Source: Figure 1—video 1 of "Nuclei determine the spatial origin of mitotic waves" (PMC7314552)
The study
The authors use cell-free cycling extracts made from Xenopus laevis eggs, which keep alternating between interphase and mitosis in vitro, to study how the timing of mitosis is coordinated over long distances. Extract is drawn into thin Teflon tubes and filmed by time-lapse fluorescence microscopy at 24°C.

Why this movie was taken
It is the basic tube experiment of the first figure. The tube is about 100 µm wide and holds untreated extract with added demembranated sperm nuclei (about 250 per µl). There are no cells; nuclei assemble in the shared cytoplasm. Green is GFP-NLS, a fluorescent protein with a nuclear localization signal: it is imported into nuclei that have an intact envelope and is not held there when the envelope breaks down in mitosis. Single panel, tube lying horizontally. The clock is in minutes, about 1.1 min between frames, 8.86 h in total. Scale bar 200 µm.

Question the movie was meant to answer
How does the GFP-NLS signal change over time at different positions along the tube, and how does the timing at one position relate to that at others?

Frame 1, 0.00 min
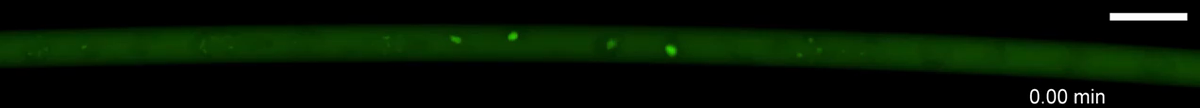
The tube holds one continuous cytoplasm, Xenopus egg extract with no cells or membranes dividing it, so any nucleus can share soluble regulators with its neighbours. Known from other work, cyclin B synthesis gradually activates Cdk1, which drives entry into mitosis and breaks down nuclear envelopes; APC/C then destroys cyclin, Cdk1 activity falls, and envelopes rebuild around the chromatin. Added sperm chromatin supplies the template for nuclei, and importins carry GFP-NLS through their pores, so the reporter concentrates in a nucleus during interphase and disperses at mitosis. Cdk1 activation is self-amplifying, and its regulators diffuse, so neighbouring regions could influence each other's timing. The experiment asks whether positions along about 3 mm of tube cycle independently, together or in an ordered sequence.

At the start, much of the GFP-NLS is still spread through the cytoplasm, but four compact bodies near the middle already hold more of it, to differing degrees. These are probably nuclei with import-competent envelopes, which makes their surroundings interphase-like. Elsewhere there are only small, faint specks, as in the close-up, perhaps sperm chromatin at an earlier stage of nuclear assembly, or small aggregates. One frame cannot show whether import is rising or falling, so no timing order can be read yet.

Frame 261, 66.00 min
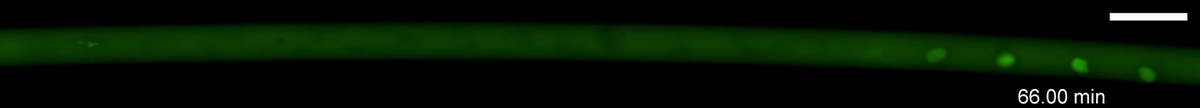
The extract has gone through two rounds of nuclear import and mitotic dispersal, and positions along the tube take turns. In the first round the three brightest middle nuclei and a small nucleus near the left end led, losing GFP-NLS between about 14 and 19 min, while nuclei on both sides held it until 21–33 min. The faint specks noted earlier were therefore mostly nuclei at an earlier stage. In the second round the left nucleus released its reporter first, by 49.5 min, ahead of the heavily loaded middle nucleus at about 53 min, which briefly left a diffuse cloud. Dispersal then passed outward from both sites and met between them at about 62–64 min, at roughly 40 µm/min there and faster to the right of the middle. By 66 min only right-end nuclei remain filled, and the left nucleus is already resuming import.

In the first round a dim middle nucleus outlasted bright neighbours on both sides by several minutes, so strong import goes with early breakdown, probably because both reflect an earlier local cycle. A spreading wave or merely staggered local clocks could both explain the order. One nucleus reformed as two clumps that later merged, perhaps after incomplete chromatin separation.

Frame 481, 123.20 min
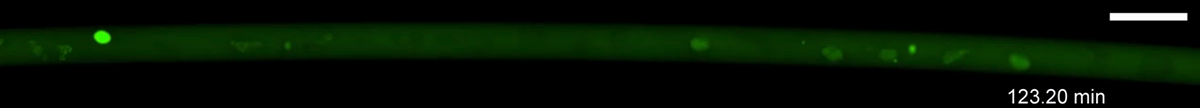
Mitosis now sweeps from the left end through the middle, and the left nucleus has become the clear leader. It rebuilt as two lobes and broke down first, at about 85 min, spilling GFP-NLS into a halo while neighbours on both sides kept theirs. Dispersal then passed rightward from nucleus to nucleus, crossing roughly 800 µm between 104 and 123 min, about 40 µm/min. Simple protein diffusion would need hours.

Interphase at the left nucleus stayed near 20 min, whereas in the middle it nearly doubled: nuclei there resumed import by about 76 min yet held GFP-NLS until 104–123 min. The middle nucleus that led there before now concentrates only about a quarter as much reporter, while the left nucleus has loaded more each round. Its local Cdk1 activation is probably faster because it concentrates mitotic regulators; known from other work, nuclei pace extract mitosis (PMC7755385). It has already reassembled into a single, very bright body.

The two right-end nuclei, among the last to reassemble, also dispersed before their inner neighbours, suggesting a second front from that side. This sequence favours self-amplifying Cdk1 waves, but staggered clocks with different periods remain possible.

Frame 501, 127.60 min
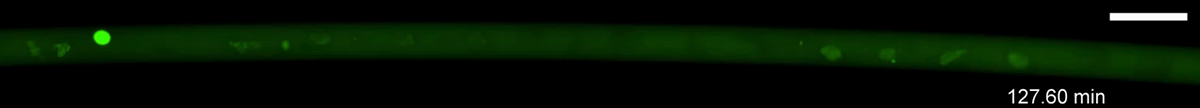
Mitosis has moved one nucleus further right, while the left side is already in the next interphase. The nucleus just right of centre dimmed by 124.3 min and lost its GFP-NLS by 125.4 min, so envelope breakdown empties it in about 2 min, whereas refilling takes many minutes. That abruptness fits switch-like Cdk1 activation. The next large nucleus, about 340 µm further right, still holds its reporter; at the earlier 40 µm/min, the front would need roughly 8 min to reach it.

The outermost remaining right nucleus held a nearly steady signal until 126.5 min and has only now begun to dim, possibly an early sign of the second front arriving from that end. A small, bright body between right-hand nuclei vanished within a frame while both neighbours stayed filled; it may have been a small nucleus that ruptured or left focus, so it is weak evidence about timing.

Behind the left front, the bright nucleus stays filled and rounds up, while neighbours remain faint and irregular, probably still rebuilding envelopes.

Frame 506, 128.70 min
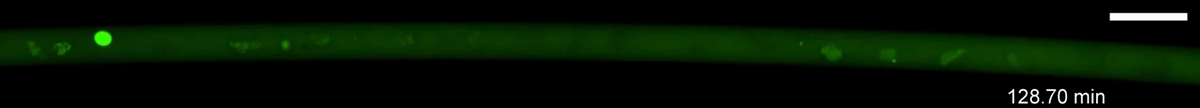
The outermost remaining right-hand nucleus has now entered mitosis: it still held GFP-NLS, though dimmer, at 127.6 min, but only a faint, diffuse trace is left at 128.7 min. The dimming seen at 127.6 min was therefore probably the start of envelope breakdown, and most of the reporter leaves within two frames. The three nuclei to its inner side keep their reporter, the nearest only about 170 µm away, so mitotic entry is still local.

The two nuclei at the right end dispersed earlier, so mitosis is now progressing inward from that side, strengthening the case for a second front. Cdk1 activation probably spreads toward the remaining interphase nuclei from both directions; if so, the middle one of the three could be among the last to break down. Staggered local clocks could still give this order.

On the left, the bright nucleus keeps its GFP-NLS, with no clear change in its neighbours.

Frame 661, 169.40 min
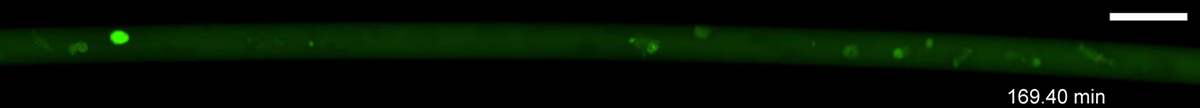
The bright left nucleus has paced another mitotic sweep, so the matching frames hide a full round of breakdown and reassembly. It broke down at about 130 min, brightening the surrounding cytoplasm with released GFP-NLS, about 45 min after its last breakdown and roughly 10 min longer than the cycle before. Its left neighbours emptied next, by 141.9 min, while mitosis also moved rightward from nucleus to nucleus, reaching those about 1.1 mm away between 161.7 and 169.4 min. That gives about 30 µm/min, slower than the earlier 40; spread in both directions supports this nucleus as a local source.

Import restarted there at about 150 min, and the nucleus has since rounded up and refilled, depleting nearby cytoplasm.

Among the three right-hand nuclei the outer two emptied at about 132–133 min and the middle one last, by 136.4 min, as expected if two fronts met there. Reassembly then also proceeded inward from both sides. The right-end nucleus has emptied again while inner ones keep importing, so the second front probably recurs. Repeated ordering favours Cdk1 waves, though phase-locked gradients could mimic them.

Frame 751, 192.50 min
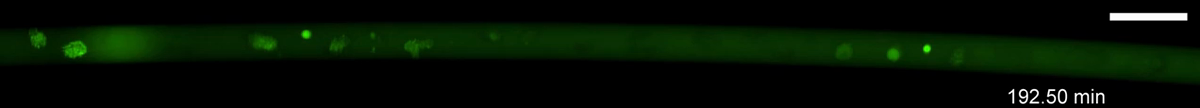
The left source has fired again while its previous mitotic sweep is still finishing about 1.8 mm away, so two successive rounds coexist in one cytoplasm. The bright left nucleus kept importing and swelling, then lost its envelope at about 192 min, leaving a diffuse GFP-NLS cloud while its neighbour about 100 µm away stayed filled. This cycle took about 62 min, against about 45 min before. Extracts commonly slow with age, perhaps as energy or cyclin synthesis declines.

The older front emptied successive nuclei by 180.4, 184.8 and 192.5 min, so it kept its pace of about 30–35 µm/min over the whole tube. Nuclei behind it resumed import in the same left-to-right order, so mitotic exit follows the entry sequence.

From the right end, nuclei emptied inward more slowly, at roughly 17 µm/min, leaving three filled nuclei and a partly emptied outer one between converging fronts. This strengthens the two-front reading; Cdk1 waves probably link these positions, although phase-locked gradients remain possible.

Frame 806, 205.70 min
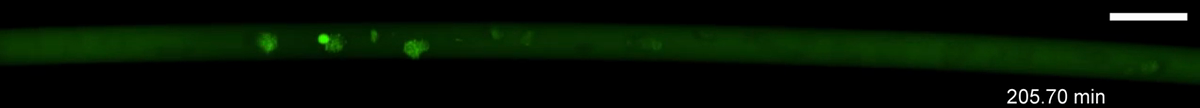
Mitosis is now spreading both ways from the left source, and it appears to cross single nuclei as an edge. At 196.9 min the source's nearest left neighbour had lost GFP-NLS from its source-facing side while the far side still held it, and it was nearly empty by 199.1 min. The next nucleus out stayed filled until then, kept only an outer remnant at 202.4 min and was empty by 203.5 min. The first large nucleus to the right is now losing its source-facing side too. Such directional breakdown is hard to explain by independent nuclear clocks and favours a Cdk1 wave, moving here at perhaps 20–25 µm/min, though local envelope rupture could also spread across a nucleus.

The right-hand group emptied from its outer members inward: the two central bodies held GFP-NLS through 196.9 min and lost it by 199.1 min, as expected where two fronts meet. Behind these fronts, faint nuclei are resuming import, including one at the right end.

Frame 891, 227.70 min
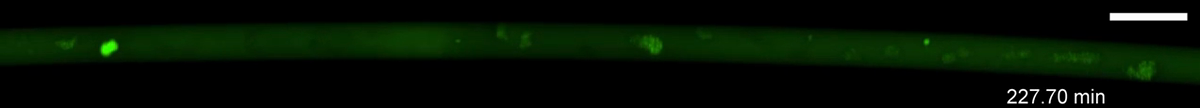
The mitotic front from the left source keeps moving right, emptying one nucleus after another in order of distance. The first large nucleus lost its GFP-NLS by 210.1 min. In the next pair, the source-side body dimmed first while its partner stayed filled, and both were empty by 217.8 min. A small nucleus followed by 221.1 min, then a large one by 227.7 min. That last nucleus was still importing until about 221 min, lost only its source-facing side by 224.4 min, then dispersed into a diffuse halo, supporting the edge-like crossing noted before.

The front covered about 380 µm at roughly 20 µm/min, slower than the earlier 35. Cdk1 activation probably now spreads more as a self-sustaining wave, with less help from synchronised local clocks, though extract ageing could also slow it.

Behind it, the source resumed import at 213.4 min as two lobes that are merging, and its left neighbour followed by 224.4 min. Right-hand nuclei are also refilling, while the nucleus just right of centre is still importing, about 600 µm ahead of the front.

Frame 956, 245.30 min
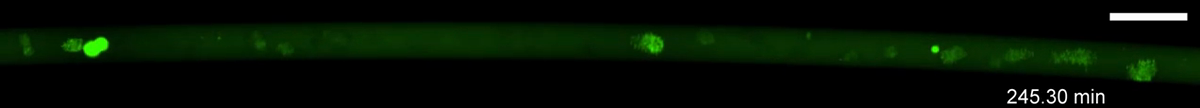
The mitotic front from the left source is still moving outward at about 20 µm/min, with mitotic exit following behind it. In the pair left of centre, the source-side nucleus faded between 234.3 and 238.7 min, and its partner about 60 µm further on faded by 242.0 min. The large central nucleus remains filled, about 330 µm beyond the pair, with no sign of breakdown.

Behind the front, import became detectable outward from the source at about 234, 238 and 245 min over some 200 µm, nearly the same speed. The delay between entry and exit therefore seems similar along this stretch, as expected if APC/C activation follows Cdk1 locally. Import also reached the far-left nucleus by 231 min.

The source has swollen and moved left while its neighbour moved right, bringing them almost into contact, perhaps through microtubule pulling or cytoplasmic flow. Its two lobes remain distinct, so the merging noted earlier has not been completed. Right-hand nuclei keep accumulating GFP-NLS, and no new front has started at either end.

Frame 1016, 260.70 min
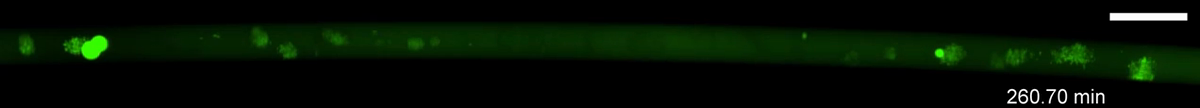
The left mitotic front has reached the middle of the tube and carried on beyond it. The large central nucleus kept GFP-NLS through 251.9 min, then emptied by 255.2 min into a diffuse cloud. Its source-facing margin had drawn in beforehand while the far edge stayed put, consistent with entry from the source side, although compaction could look similar. The small nucleus about 145 µm beyond it stayed filled at 257.4 min and was empty by 260.7 min. The front therefore still moves at roughly 20–30 µm/min, without clear further slowing.

Behind it, nuclear import is restarting outward: one nucleus became detectable by 247.5 min and a pair about 210 µm further on by 251.9 min. Envelope reassembly thus follows in the same order.

The source remains filled about 70 min after its last breakdown, so its cycle has lengthened again, probably because the extract is ageing. At the right end, the outermost nucleus has just lost a strip of its outer side, so an opposing front is probably arriving there; its inner neighbours retain their reporter.

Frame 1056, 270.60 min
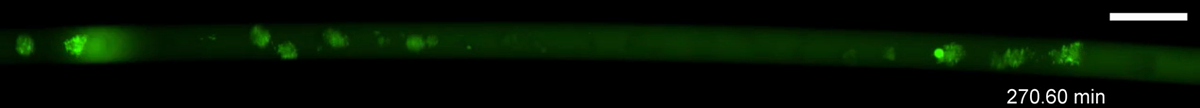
The left source has started another round, while mitosis has already spread inward from the right end. The source's two lobes coalesced into nearly one body by 268.4 min; it then began leaking on the side away from its touching neighbour and by 270.6 min had spilled its GFP-NLS into the surrounding cytoplasm. This cycle took about 78 min, so lengthening continues. The touching left neighbour stayed filled and patchy, so its envelope still holds reporter; it looks brighter mostly because the released cloud surrounds it, and any extra import is small at most.

At the right end, the outermost nucleus, already eroding from its outer side at 260.7 min, was empty by 265.1 min. The next nucleus inward is now missing its outer side, with a sharp inner remnant. Breakdown has therefore covered about 160 µm at roughly 20 µm/min, and its inward-facing edge mirrors the left front, strengthening the case for a Cdk1 wave.

A small body right of the middle emptied between 265.1 and 268.4 min, consistent with the older left front still advancing. The filled right-hand nuclei now probably lie between converging fronts.

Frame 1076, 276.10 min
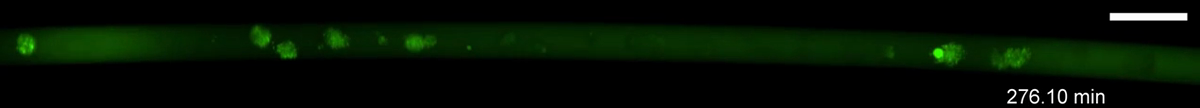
Mitosis is sweeping away from both ends' early sites, crossing single nuclei as an edge. The source's touching left neighbour lost GFP-NLS from its source-facing side first: its filled region shrank away from the source at 272.8 and 273.9 min, and it was empty by 275.0 min. Crossing about 70 µm took roughly 4 min, so the local pace is near 16 µm/min. The far-left nucleus stays filled, so it probably breaks down next.

The partly emptied right-hand nucleus mirrors this, leaving a shrinking inner remnant that vanished by 275.0–276.1 min. That nucleus had no touching partner, so rupture passing between nuclei in contact cannot explain both cases; a Cdk1 wave fits better. Patchy remnants suggest separately enclosed compartments that break down in turn, though this is a guess.

A faint body right of the middle emptied by 272.8 min, consistent with the older left front approaching the two large right-hand nuclei, which remain in interphase. The source's released reporter is spreading, probably by diffusion.

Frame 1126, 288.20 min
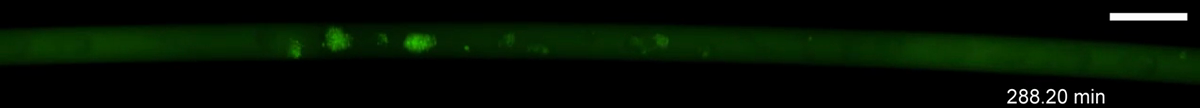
Two mitotic fronts have now met between the two large right-hand nuclei, each entering its nucleus from the opposite side. The outer nucleus lost GFP-NLS from its right-end side, shrank to an inner remnant at 280.5 min and was empty by 281.6 min. In the inner nucleus, the very bright compact body on the opposite side faded first (281.6 min), leaving a more central, fading remnant at 283.8 min and none by 286.0 min. A small body about 125 µm before it had emptied by 278.3 min, so the older left front probably arrived at roughly 25 µm/min, although that heavily loaded compartment might simply have ruptured early. Cdk1 waves should annihilate here, since each runs into cytoplasm already in mitosis.

The newer left front emptied the far-left nucleus by 280.5 min and, going right, is crossing the pair source-side first at about 17 µm/min. Ahead of it, larger nuclei remain in interphase. Behind the older front, import is restarting successively rightward, and a faint body is appearing at the right end.

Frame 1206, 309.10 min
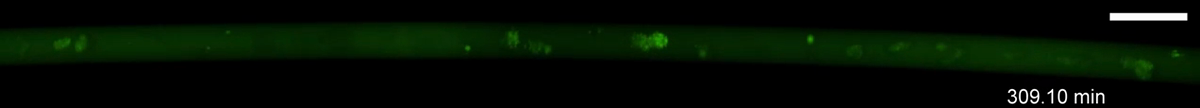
The left source's mitotic front has advanced through four successive sites at about 20 µm/min. The pair's last member emptied by 291.5 min, the next large nucleus by 298.1 and the small one by 301.4. The large, heavily loaded nucleus flattened on its source-facing side at 301.4 min, kept only a far-side remnant at 305.8 and was empty by 309.1, leaving a diffuse cloud of GFP-NLS. Bright and faint nuclei fell in order of distance, so position matters more than nuclear load here, as expected for a Cdk1 wave. The nuclei beyond are still importing.

Mitotic exit retraces entry at both ends. The probable source resumed import near 296 min, about 25 min after breakdown, against about 20 min last round and 16 min in the first; mitosis is therefore lengthening too, although most of the added cycle time has been in interphase. On the right, import restarted successively rightward between about 296 and 306 min and inward from the end. Reassembly is converging on the zone where the fronts met, supporting that collision.

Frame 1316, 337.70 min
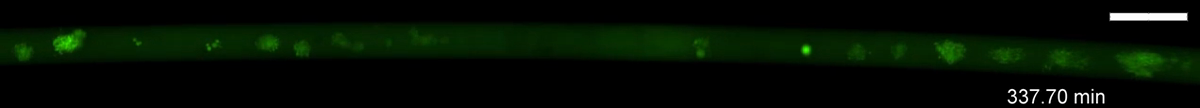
Mitosis is now a travelling band, with breakdown at its leading edge and reassembly at its rear. The near member of the pair just left of centre emptied between 313.5 and 317.9 min; its partner kept only a far-side remnant until then and was empty by 323.4. The large nucleus beyond kept concentrating GFP-NLS until the front arrived, showed a sharp, flat source-facing edge at 332.2 min, then dispersed into a diffuse halo by 337.7. Breakdown thus travelled about 350 µm at roughly 20 µm/min, unchanged, as expected for a self-sustaining Cdk1 wave. The small nucleus about 130 µm ahead remains filled.

Import became visible successively rightward behind it, from about 318 to 338 min, at a broadly similar pace. Nuclei lacking import span roughly 400–700 µm, matching about 25 min of mitosis at this speed.

The source and right-hand nuclei keep filling, including those where the fronts met. No large nucleus at either end has broken down yet, consistent with the lengthened interphase.

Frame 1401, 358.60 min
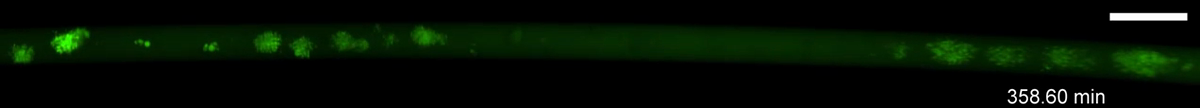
The mitotic front from the left source has crossed the sparsely populated middle and now approaches the large right-hand nuclei. The small nucleus just ahead of it kept only a one-sided remnant at 341.0 min and was empty by 344.3. The bright compact body about 270 µm further on vanished between 344.3 and 348.7 min, too soon for the usual 20 µm/min. The faint body another 130 µm beyond faded gradually until 355–358 min, giving roughly 25–30 µm/min over the whole stretch. The bright body therefore probably ruptured slightly early, as its counterpart may have done last round, though the front could have accelerated.

Import is intensifying behind the front, and faint bodies near the former pair became visible around 352–358 min, over 30 min after its breakdown. Mitosis there may be lengthening too.

The source is still concentrating GFP-NLS in its patchy lobes about 88 min after its last breakdown, exceeding its previous cycle. The right end also remains in interphase, so this time the left front may travel further before meeting opposition.

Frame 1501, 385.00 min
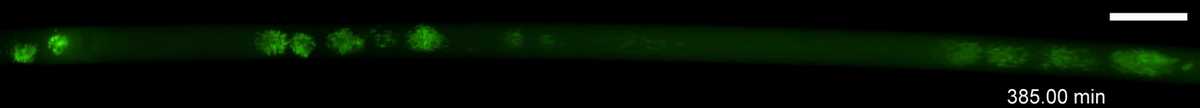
The left mitotic front is now invading the right-hand group unopposed, while a new round begins at the left. The group's small leading body emptied by 367.4 min. The large nucleus beyond lost its source-facing side by 376.2 and is now mostly dispersed, suggesting slower travel, roughly 10 µm/min. Its outer neighbours remain filled. Last round this group broke down mainly from the outer end; the left front now reaches it first, as expected if a faster-cycling region gains territory through Cdk1 waves.

The new round appears first in the small compact body about 190 µm right of the lobed nucleus: its main part emptied at about 370 min and its last scrap by 376.2. The compact body about 170 µm to its right and the facing lobe of the lobed nucleus, at a similar distance on the other side, then gave way together at about 379–381 min. The lobed nucleus is now a left remnant beside a GFP-NLS cloud. Symmetrical delays at about 20 µm/min place this round's origin at or near the small body rather than in the most heavily loaded nucleus.

Mid-tube, import reappeared only about 40 min after breakdown, supporting longer mitosis.

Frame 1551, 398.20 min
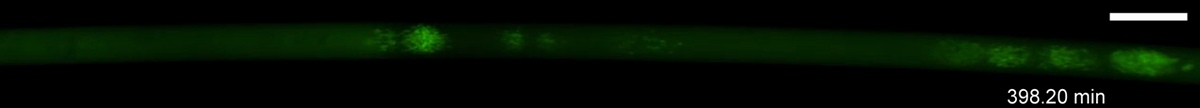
The new left mitotic front is spreading both ways at its usual pace, although the cycle behind it has lengthened sharply. The lobed nucleus's last remnant dispersed by 387.2 min, about 116 min after its previous breakdown, against about 78 min the round before. The far-left nucleus then drew in from its inner side, kept only an outer scrap at 390.5 min and was empty by 392.7. Going right, the touching pair emptied by 388.3 and 392.7 min and the next large nucleus by 398.2, each losing its source-facing side first. That is roughly 20 µm/min, so ageing probably slows the local clock far more than Cdk1 wave propagation. The bright nucleus just ahead is still filled.

In the right-hand group, the leading nucleus faded from its inner side outward over about 25 min, where earlier nuclei emptied in a few, and a faint, patchy body still marks its place. Its neighbour about 110 µm further out remains filled, well after the usual delay. The front there has therefore slowed and probably stalled inside this nucleus, unless the nucleus is simply leaking.

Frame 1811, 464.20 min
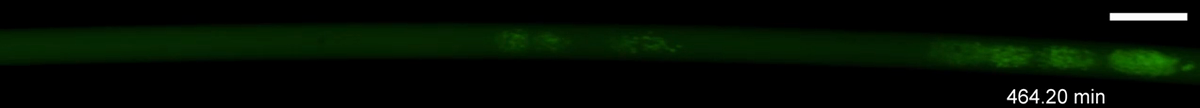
Cycling has all but stopped, leaving the tube divided between a left part without importing nuclei and a middle and right still in interphase. The last left front emptied a small nucleus by about 400 min, then took about 10 min to cross the large, bright neighbour, whose filled region shrank away from the source until a last far-side scrap dispersed by about 411 min. That is only about 11 µm/min, half its pace just before. The next pair, about 220 µm further on, should have broken down near 420 min at 20 µm/min or by about 430 at the slower pace, yet still holds GFP-NLS at 464.2. The front therefore slowed and then stalled.

Behind it, no nucleus has resumed import, even at the lobed nucleus about 77 min after its dispersal, so this region is probably arrested in mitosis or unable to rebuild envelopes. The ageing extract has probably run short of ATP or cyclin synthesis, so the Cdk1 wave can neither advance nor be reset by APC/C. The partly faded leading right-hand nucleus and its filled neighbours barely change, supporting a stalled front there too.

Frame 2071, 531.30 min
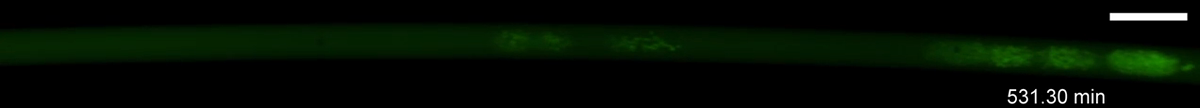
The extract has stopped cycling: over these 67 min no nucleus breaks down, none reappears and no mitotic front moves. The left part still has no importing nucleus, about 144 min after the lobed nucleus dispersed, whereas envelopes earlier rebuilt within about 16–40 min. Ahead of the stalled front, the middle pair and its neighbour keep patchy GFP-NLS with at most slight dimming, and the right-hand nuclei stay filled, the brightest included. Their envelopes therefore still hold the reporter, but whether import continues or GFP-NLS is merely trapped cannot be told.

The boundary now looks permanent, so the extract has probably lost both the Cdk1 activation needed to advance mitosis and the ability to complete exit, perhaps through ATP depletion. The reporter cannot distinguish mitotic arrest on the left from failed envelope assembly.

While the extract was active, repeated ordered sweeps at mostly 20–40 µm/min, directional crossing of nuclei and colliding fronts linked timing between positions, best explained by Cdk1 waves.

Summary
The nuclei share one cytoplasm, so regulators of mitosis can spread between them. GFP-NLS accumulates in nuclei during interphase and disperses when envelopes break down. Known from other work, Cdk1 activation drives mitotic entry and APC/C resets it.

At 0 min four middle nuclei were already importing; the brightest of them and a small left nucleus broke down first, at 14–19 min. The left nucleus already led the second round (49 against 53 min), then loaded more reporter each time and broke down again near 85, 130, 192 and 270 min. Mitosis spread from it in both directions, at about 40 µm/min at first, 30 by the fourth round and 20 afterwards. A second front repeatedly came inward from the right end and met the left one near 135, 198 and 284 min.

Nuclei emptied and refilled in matching order. The left cycle lengthened from about 35 to 45, 62, 78 and 116 min, probably through ageing; mitosis lengthened less than interphase. The last left front slowed to about 11 µm/min and stalled after 411 min; by 531 min the left part had no importing nuclei, while middle and right nuclei still held reporter.

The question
At each position GFP-NLS rises slowly and falls within minutes, and neighbouring positions do so in sequence, with delay growing with distance from an early site. The movie answers this clearly. The 260.7 and 337.7 min frames show filled nuclei at both ends while the middle has largely emptied behind a passing front; the sequences at 196–228, 270–288 and 291–338 min show the order directly.

The mechanism is answered only partly. Nuclei emptying source-side first, a steady 20 µm/min while the cycle nearly doubled, and meeting fronts favour self-sustaining Cdk1 waves. The faster early spread probably includes merely staggered clocks; other extracts also begin nearly in step and then form ordered waves (PMC11237086). Cdk1 was not measured here.

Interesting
1. The left pacemaker strongly concentrated reporter (169.4 min), and the middle lost its lead as its nuclei imported less. Nuclei may speed their local clock by concentrating mitotic regulators, as proposed for other extracts (PMC7755385). Moderately sure: a small compact body led the last round, and many bright nuclei did not lead. Test: vary nuclear density or block import, then map where waves start.

2. Round nuclei became larger, patchy and lobed (260.7, 337.7 min), and parts sometimes emptied in turn. DNA may replicate without proper separation, leaving partly fused, separately enclosed compartments. The shapes are clear, the cause a guess. Test: image DNA, membrane and lamin together, with replication inhibited in some tubes.

3. The final front stopped, leaving two stable territories (531.3 min). Ageing may remove both wave advance and mitotic exit, perhaps through ATP depletion. Sure of the stall, unsure whether the left is mitotic or simply cannot rebuild envelopes; other extracts, when concentrated, tend to arrest in mitosis (PMC11237086). Test: follow a Cdk1 activity sensor and chromatin condensation, and see whether fresh energy mix prolongs cycling.

